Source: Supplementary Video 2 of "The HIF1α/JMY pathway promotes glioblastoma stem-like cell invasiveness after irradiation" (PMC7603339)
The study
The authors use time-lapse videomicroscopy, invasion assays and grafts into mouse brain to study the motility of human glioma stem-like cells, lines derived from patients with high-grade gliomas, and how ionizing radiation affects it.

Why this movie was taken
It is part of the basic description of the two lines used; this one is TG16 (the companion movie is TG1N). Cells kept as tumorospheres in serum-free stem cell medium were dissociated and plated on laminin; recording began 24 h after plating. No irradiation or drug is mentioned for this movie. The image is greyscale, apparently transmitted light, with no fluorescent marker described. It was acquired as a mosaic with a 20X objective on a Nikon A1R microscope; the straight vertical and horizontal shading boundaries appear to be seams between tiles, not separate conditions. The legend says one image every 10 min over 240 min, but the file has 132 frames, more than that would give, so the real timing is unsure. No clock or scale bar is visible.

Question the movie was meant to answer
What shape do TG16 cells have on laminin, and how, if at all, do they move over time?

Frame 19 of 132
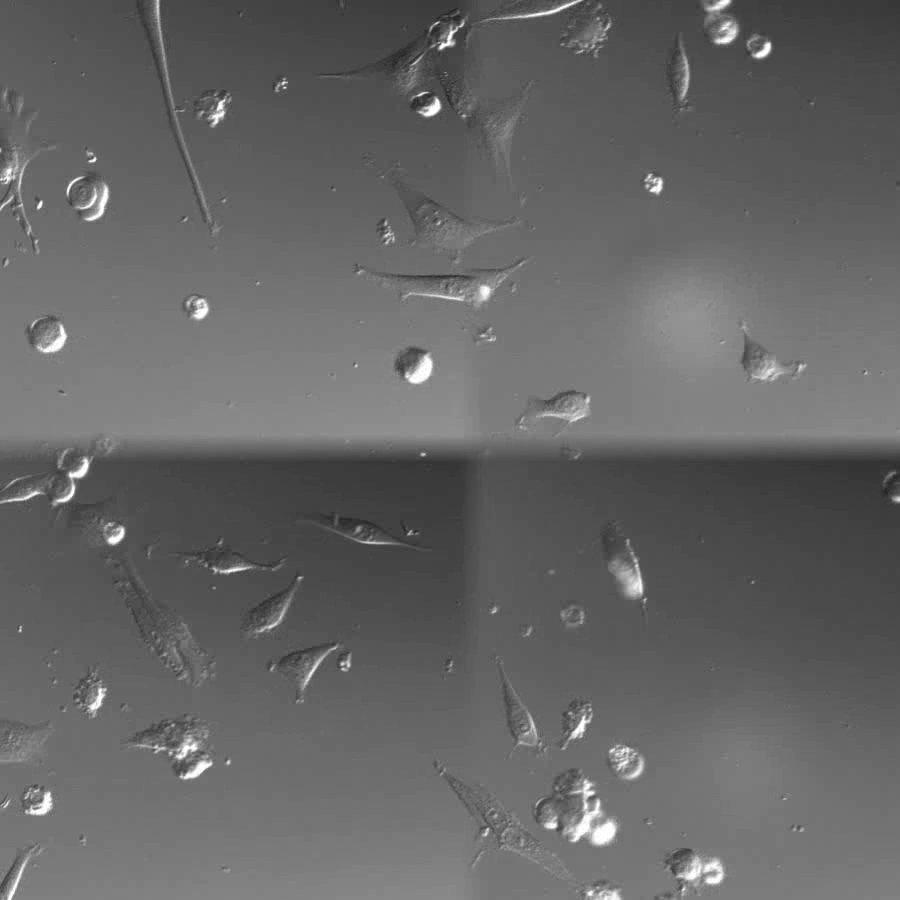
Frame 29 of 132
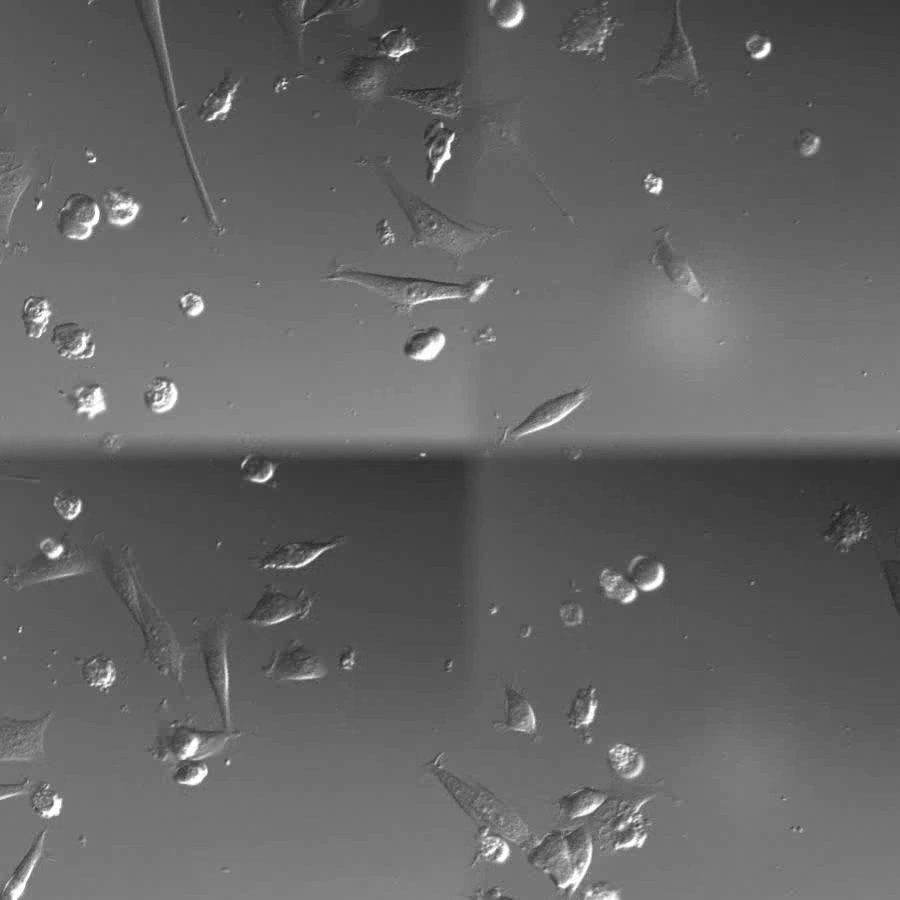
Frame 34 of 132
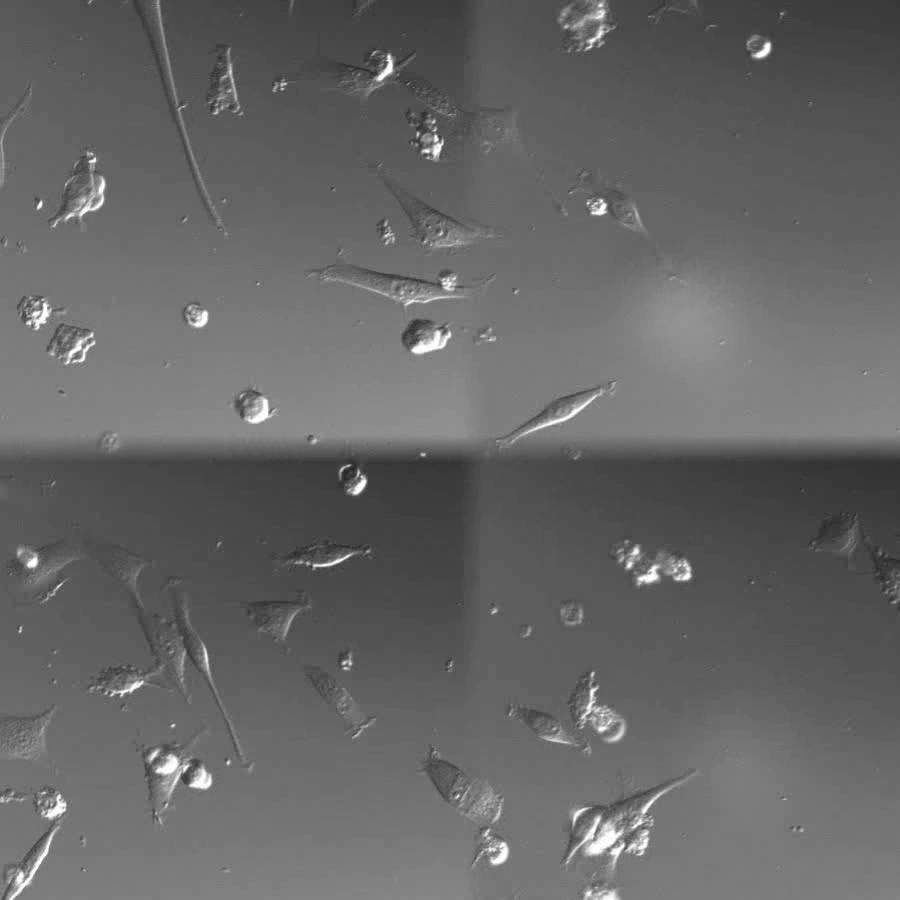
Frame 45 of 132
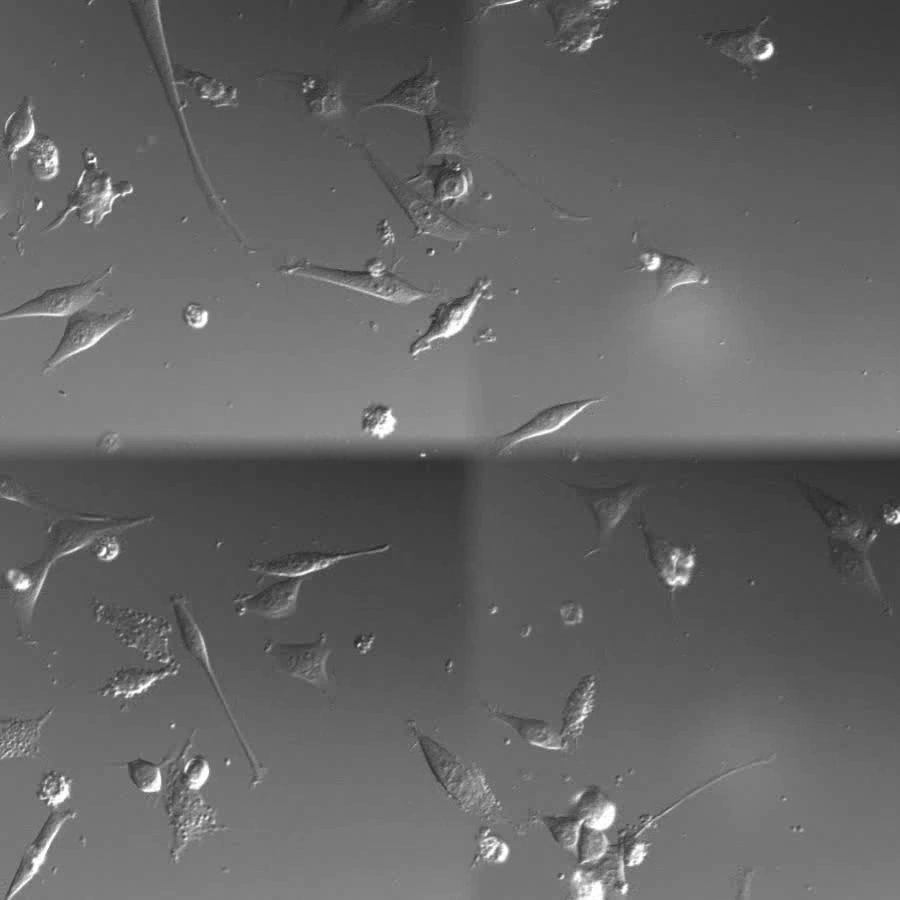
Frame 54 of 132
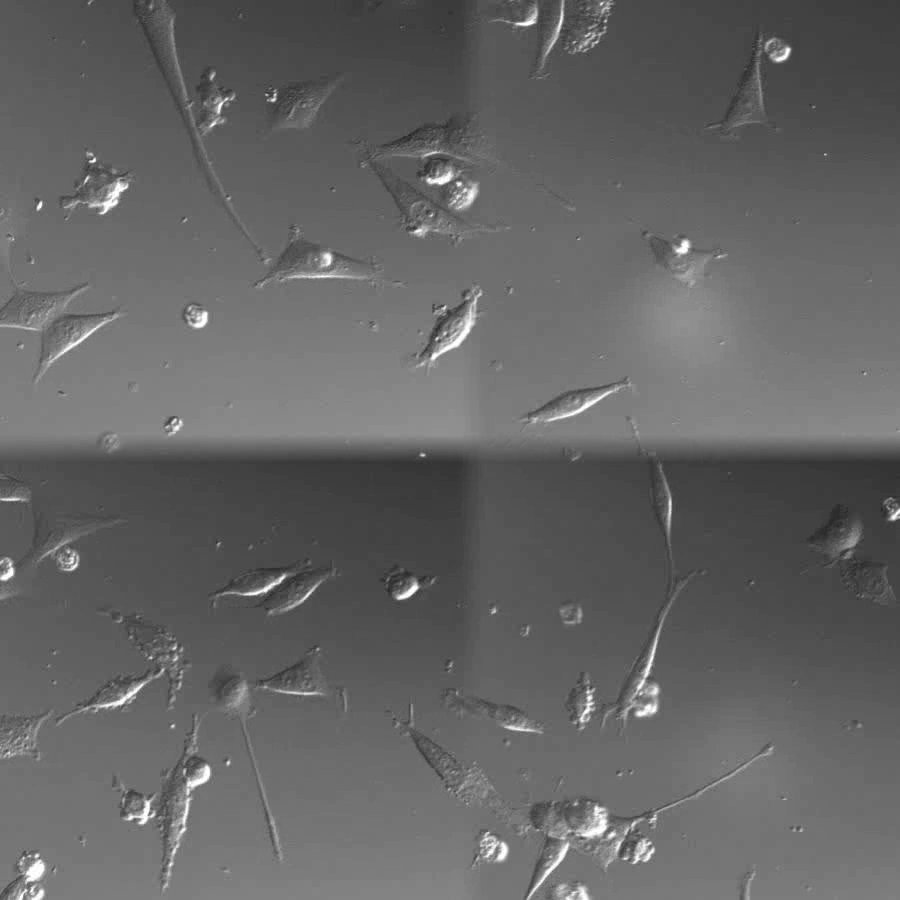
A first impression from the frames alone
Candidate failed cytokinesis: a cell clefts, becomes one body again and later lives on as a large spindle that does not divide. Seen: the cell is smooth and round from about 19, deeply cleft at 25 by the notes, one body again at 26-29, and still single through later shape changes. Its position can be followed through the sampled frames. From about 75 it is a broad, thick spindle that keeps nearly the same place and axis to the end while several neighbours divide. Inference: furrow regression would leave a binucleate, tetraploid cell, a known route to genome instability. Strong blebbing without mitosis is the main alternative.

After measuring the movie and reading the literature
A tumour cell seems to fail dividing
In a movie of untreated TG16 glioma stem-like cells, 1 of the 5 dividing cells followed rounds up, splits almost in two and is one body again at the next frame, and probably goes on as a single cell with two nuclei, although the nuclei could not be stained or counted reliably.

The first reader's sequence is there, in one cell: 1 of 5 mitoses that I followed in the TG16 movie. What is missing comes first. There is no DNA or membrane marker, my automatic count of nuclei did not confirm two, and my area test does not rule out that one daughter left.

The cell under the wide bipolar cell blebs until about frame 18, then becomes a smooth sphere (19-23) crossed at 21-22 by a bar like an edge-on metaphase plate. It elongates at 24, is deeply cleft at 25, and is one body at 26. I viewed every frame from 17 to 80 and many later ones; it contracts and re-spreads as one body and settles as a broad spindle.

Mitosis is better supported than blebbing, although this line is known to switch into a blebbing form. Control cells show the same rounding, about five frames long in two of them, and in one the same bar, and then give two daughters. A fourth, larger cell also ends as two sisters.

Did it stay one cell? Afterwards its area is 1124-1369 px against 1231-1260 before. A half-volume smooth sphere would cover about 790 px, but real single daughters in two controls cover 872-1480 px. Area therefore does not decide, and free cells do appear nearby at frame 26. Sisters can also pass for one cell: the large control pair did, and so did a TG1N pair at frames 24-40 before it parted. No such parting or seam appears in any frame of the target that I viewed.

The main evidence for retained nuclei is by eye: at several frames between 82 and 95, two pairs of nucleolus-like dots and a ring round one pair. Neighbours show one nucleus. Size is no help, as one neighbour is nearly as large. Tetraploidy, chromosome separation and cause are untested.

The source paper does not report this in what I examined: main text by keyword, both supplements as text, Fig S1, Figs 4 and 5. Figs 1-3 and 6 remain unviewed. The nearest paper opened, PMC4085484, already counts 25% polyploid cells in untreated glioma stem cell cultures; PMC5438690 shows an anaphase pair becoming one cell in other tumour spheroids. What is left as new is a single live example.

Verdict: cytokinesis failure is the best explanation, about 70% likely, a new case of a known kind, with no frequency to be drawn from 1 of 5.

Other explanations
1. One daughter leaves between f25 and f26, the other is followed: about 12%. For: two blebby free cells appear within about 200 px at f26, and control daughters of 872-1480 px overlap the target's 1124-1369. Against: such floating cells drift through at other times too; the remaining body is compact, and two nuclei appear later by eye.
2. Strong blebbing without mitosis: about 8%. For: blebbing at f2-16, and TG16 is known to alternate shapes. Against: smooth sphere, bar and duration match cells that then divided.
3. Two sisters lying flush or stacked: about 6%. For: it happens here; control D looks like one spindle at f96-98 before a seam shows, and the TG1N pair looks like one cell at f24-40. Against: no seam or separation in any frame viewed, with repeated contraction and re-spreading as one body.
4. Identity swap (about 2%): every frame f33-80 viewed; f59-63 has large back-and-forth jumps but no second such cell in the crop.
5. Mitotic slippage without anaphase (about 2%): opposed by elongation and two lobes at f24-25.
Also open: binucleate before mitosis; nuclei at f1-16 cannot be counted, although f17 shows one ring.

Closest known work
PMC4085484 (opened by keyword passages), the nearest: untreated glioma stem cell cultures, fixed and phalloidin-stained, 25% polyploid cells against 6% in differentiated populations, with two or more nuclei in single cells. Same: cell type, spontaneous, same outcome. Differs: fixed counts; no live furrow regression in the passages seen (not read in full).
PMC5438690 (opened by keyword passages): spheroids of TSA/pc, HEK293 and HeLa; an anaphase pair rotates, does not separate and becomes one round cell, giving binucleates. Same: the event. Differs: cell types and setting.
Left as new: only one live example in a glioma stem-like line, without DNA marker.
Not opened, abstracts only: PMC11090133 (hepatocytes, late regression), PMC9287415 (BRAF and cytokinesis), PMC4029228 (giant cells in glioma tissue).

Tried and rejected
Area as proof that no daughter left: rejected, since single control daughters overlap the target. Automatic nucleolus detection: too noisy, not counted as support. Straightened-cell montage: wrong object in several control-1 panels and the target merged with the tile seam at f95, f97, f104 and f128; only clean panels used. Masks at f36-78 often include the neighbour; not used. Automatic round-cell search found nothing in TG1N although a rounded mitosis is plain by eye, so its zero is not evidence. TG1N f13-40 as a second failure: rejected, bodies part at f44-52. Large cell at f66-76 as another failure: rejected, seam between two sisters later. Lobed round cell at (85,200), f10-28: no division seen; it later spreads.

